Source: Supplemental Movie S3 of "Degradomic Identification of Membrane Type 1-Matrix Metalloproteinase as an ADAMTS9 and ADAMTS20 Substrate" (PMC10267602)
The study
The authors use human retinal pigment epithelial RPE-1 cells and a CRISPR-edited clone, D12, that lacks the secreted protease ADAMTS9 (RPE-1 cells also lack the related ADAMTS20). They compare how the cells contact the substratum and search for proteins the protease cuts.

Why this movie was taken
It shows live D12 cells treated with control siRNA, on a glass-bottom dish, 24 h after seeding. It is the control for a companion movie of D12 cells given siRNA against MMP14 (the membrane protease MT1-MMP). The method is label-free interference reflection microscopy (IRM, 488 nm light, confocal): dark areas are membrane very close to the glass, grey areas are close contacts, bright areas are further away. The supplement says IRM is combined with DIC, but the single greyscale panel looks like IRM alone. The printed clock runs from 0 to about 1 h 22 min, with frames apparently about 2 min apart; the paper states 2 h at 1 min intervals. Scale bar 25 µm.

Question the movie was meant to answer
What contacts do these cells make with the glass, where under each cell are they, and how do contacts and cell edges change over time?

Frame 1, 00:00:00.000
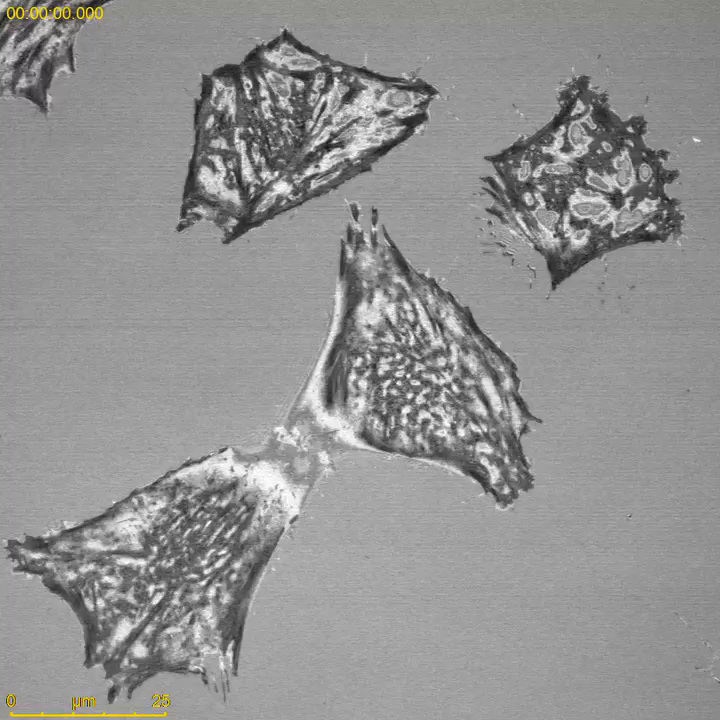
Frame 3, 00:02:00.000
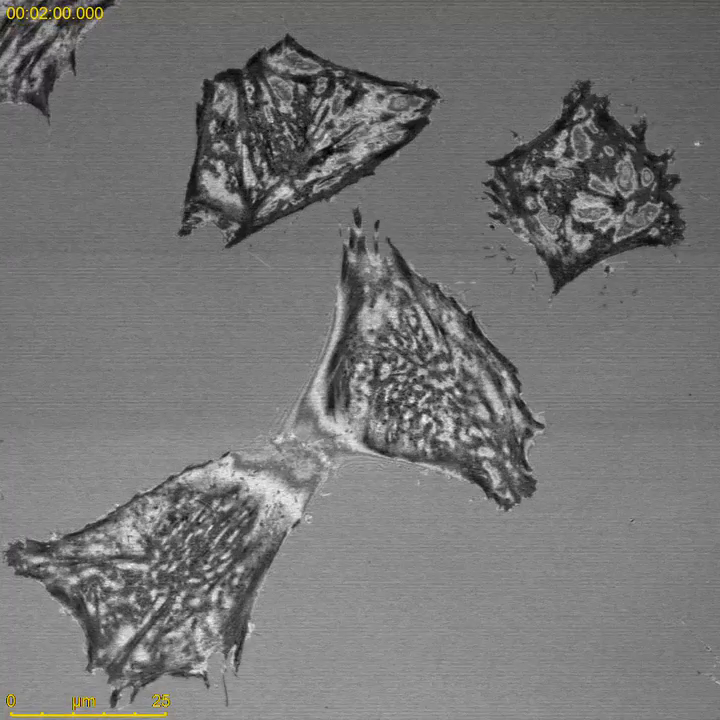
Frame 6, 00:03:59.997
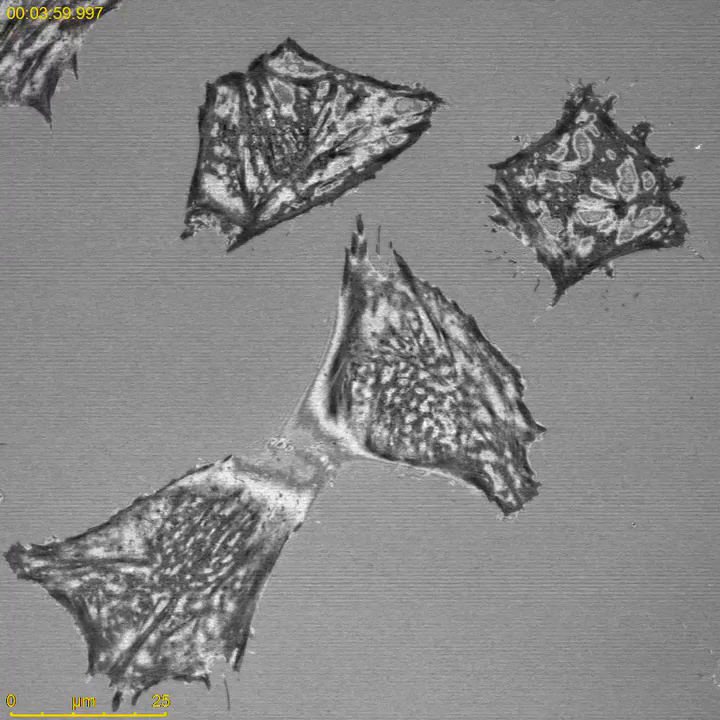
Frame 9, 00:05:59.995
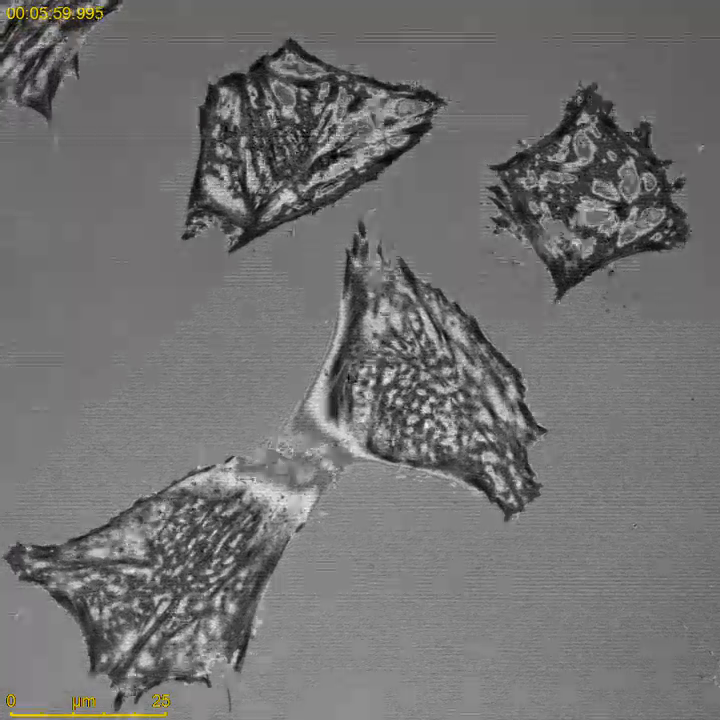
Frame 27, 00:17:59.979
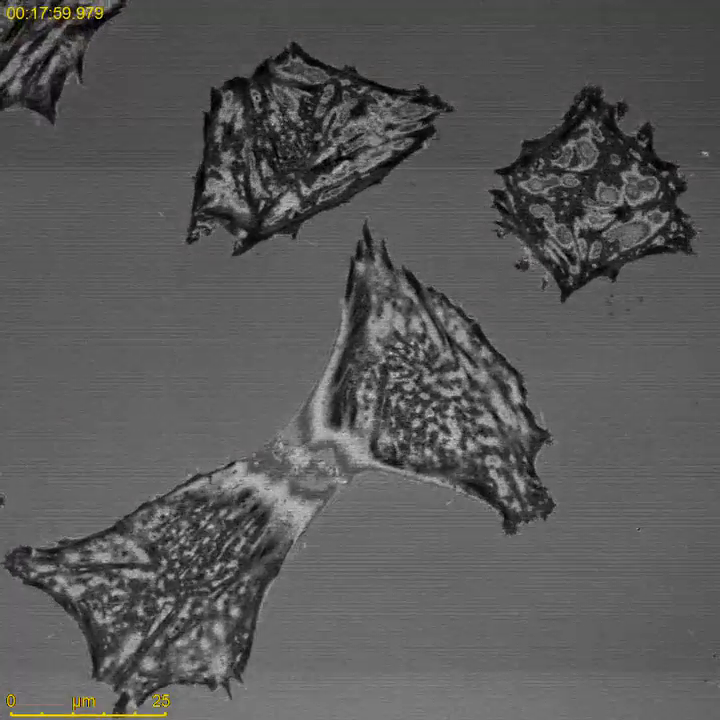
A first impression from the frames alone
The compact cell changes its mode of adhesion, from a continuous tight sheet with islands to a streaked, broken mesh. Seen: at the start most of the underside is an almost uniform dark sheet enclosing bright-rimmed, grey-centred islands. From about 54 min the lower-left part breaks into pale streaks and points, and by 1:14-1:22 much of the sheet on that side is replaced by streaks and bright patches. The neighbours never show such an extensive sheet. Inference: the same clone can hold the glass in at least two ways, and a cell can pass from one to the other in about an hour, perhaps with late spreading, a cell-cycle state or the onset of contractility. A snapshot assay of contact area would mix these states.

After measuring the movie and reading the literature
Cell loosens its rear while moving off
One cell seemed to change how it grips the glass, but mostly the tight band along its lower-left edge let go as the cell moved the other way, while the tight band at its front edge moved forward with it.

First, what cannot be tested: cause. Without adhesion, actin or cell-cycle markers, or a drug, the movie cannot tell contractility from a programme change, and no 24 h parental movie allows a genotype comparison. One test also came out against a simple rear-release account: on glass covered throughout, contact fell most under the original upper-right part of the cell (0.64 to 0.28) and little at the lower left (0.45 to 0.38).

What is seen, in one cell: the lower-left third of the compact cell loses dark contact (0.55 to 0.38), with rear and front diverging after about 52 min, as the reader noted. The whole cell changes less than the title implies (0.53 to 0.45), and the upper-right third stays at 0.62 to 0.56. Sheet with islands and streaks are both present in the first and last frames.

Movement reconciles these results. The cell shifts at least 4.4 µm to the upper right. Measured from its own edge, the dark belt at the front is kept, whereas the rear belt is lost (0.74 to 0.43 at 6-12 px and 0.62 to 0.24 at 12-20 px). The belt has advanced, and the glass it left has become interior with islands. The rear margin peels and leaves tethers. Yet deep interior contact falls at both ends, so some wider remodelling is not excluded.

Counting all six measurable cells, loss is greater at the rear in 4 of 6, and in 3 of 3 that moved more than 4 µm; one of the four, the top cell, barely moved. The bottom-left cell of S3 and the lower-left cell of S4 lose contact without rear selectivity. The right-hand S4 cell shows only a weak version (0.43 to 0.36 rear, 0.49 to 0.48 front). Contrast loss is real in S3 but in simulation is not rear-selective.

The source paper already shows a close-contact leading edge and filamentous trailing edge in D12 cells, in Fig. 1B and text; Figs 5-8 and the supplement add no single-cell time course. Marker studies show interconversion of adhesion types (PMC10920918). What remains new is a time course in one cell.

A small caution survives: one cell's dark fraction moved by 0.08 in 82 min while four neighbours began at 0.39-0.53. The paper's 14-20 cells per group partly meets this. The finding is mostly ordinary migration.

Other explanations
1. Whole-cell adhesion change (late spreading, contractility, cell-cycle state), in addition to movement: about 0.18. For: total dark fraction falls (rho -0.91); fixed glass changes widely; interior falls at both ends; bottom-left and S4 lower-left fall without rear selectivity. Against: front belt unchanged; both patterns coexist from first to last frame. Decisive tests (cell-cycle reporter, paxillin, F-actin, ROCK inhibition) cannot be run here.

2. Focus, gain or display drift alone: about 0.04. For: dark level rises in all four S3 cells. Against: with local thresholds the top cell is flat (rho -0.10) and the middle cell rises (+0.65); simulated contrast loss is not rear-selective.

3. Undirected protrusion-retraction cycling of one edge: about 0.08. For: debris outside that edge at frame 1; the drift-corrected edge first moves out (181 to 175 px), then withdraws to 197. Against: the front advances steadily (rho 0.95). The movie is too short to see whether the change reverses.

4. G2 loss of adhesion (PMC6122981): part of rival 1, not testable; no rounding by 82 min.

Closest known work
Nearest: PMC10267602 (source, opened). Same: same clone and method; close-contact front and filamentous rear in a migrating D12 cell. Differs: stills. Left as new: only the time course of one cell, with the front belt kept and the rear belt lost.

PMC10920918 (opened). Same: live imaging shows focal adhesions convert to non-canonical adhesions, including migratory retraction fibres, and back; RPE1 cells also form alphaVbeta5 networks. Differs: mainly C2C12, molecular markers, no IRM in the passages read; the dark sheet cannot be equated with these networks.

PMC3534684 (opened). Same: IRM time-lapse of migrating cells; dark IRM regions usually match paxillin. Differs: rat NBT-II cells, Gleevec, punctate front adhesions.

PMC6122981 (opened). Same: adhesion area changes within single cells. Differs: HeLa and U2OS, paxillin, cell-cycle stages over hours.

PMC2684528 and PMC8921176 (not opened; abstracts): trailing-edge adhesion disassembly. Front-rear differences in close and focal contacts by IRM are textbook knowledge; no open classic paper was found in 7 searches.

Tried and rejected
Global-background segmentation merged cell and shaded background; replaced by polynomial flattening. A fixed threshold of 0.7 exaggerated losses; replaced by a local one. Phase-correlation drift was replaced by tracking debris (match scores 0.59-0.75). The S4 drift in a check was invalid (score 0.24, at the search limit), so its S4 displacements and rear-front values are discarded; redone on a bright speck (score at least 0.97), which halved the S4 right effect from -0.14 to -0.07. The compact cell's own displacement axis gives the same result as the hand-chosen one. 'Only the rear changes' was rejected by the fixed-glass test. Specificity to the compact cell was rejected: bottom-left fragments more (largest connected share 0.90 to 0.29). The upper-left cell is mostly outside the frame and was not measured; the lower cells' masks include part of their bridge.

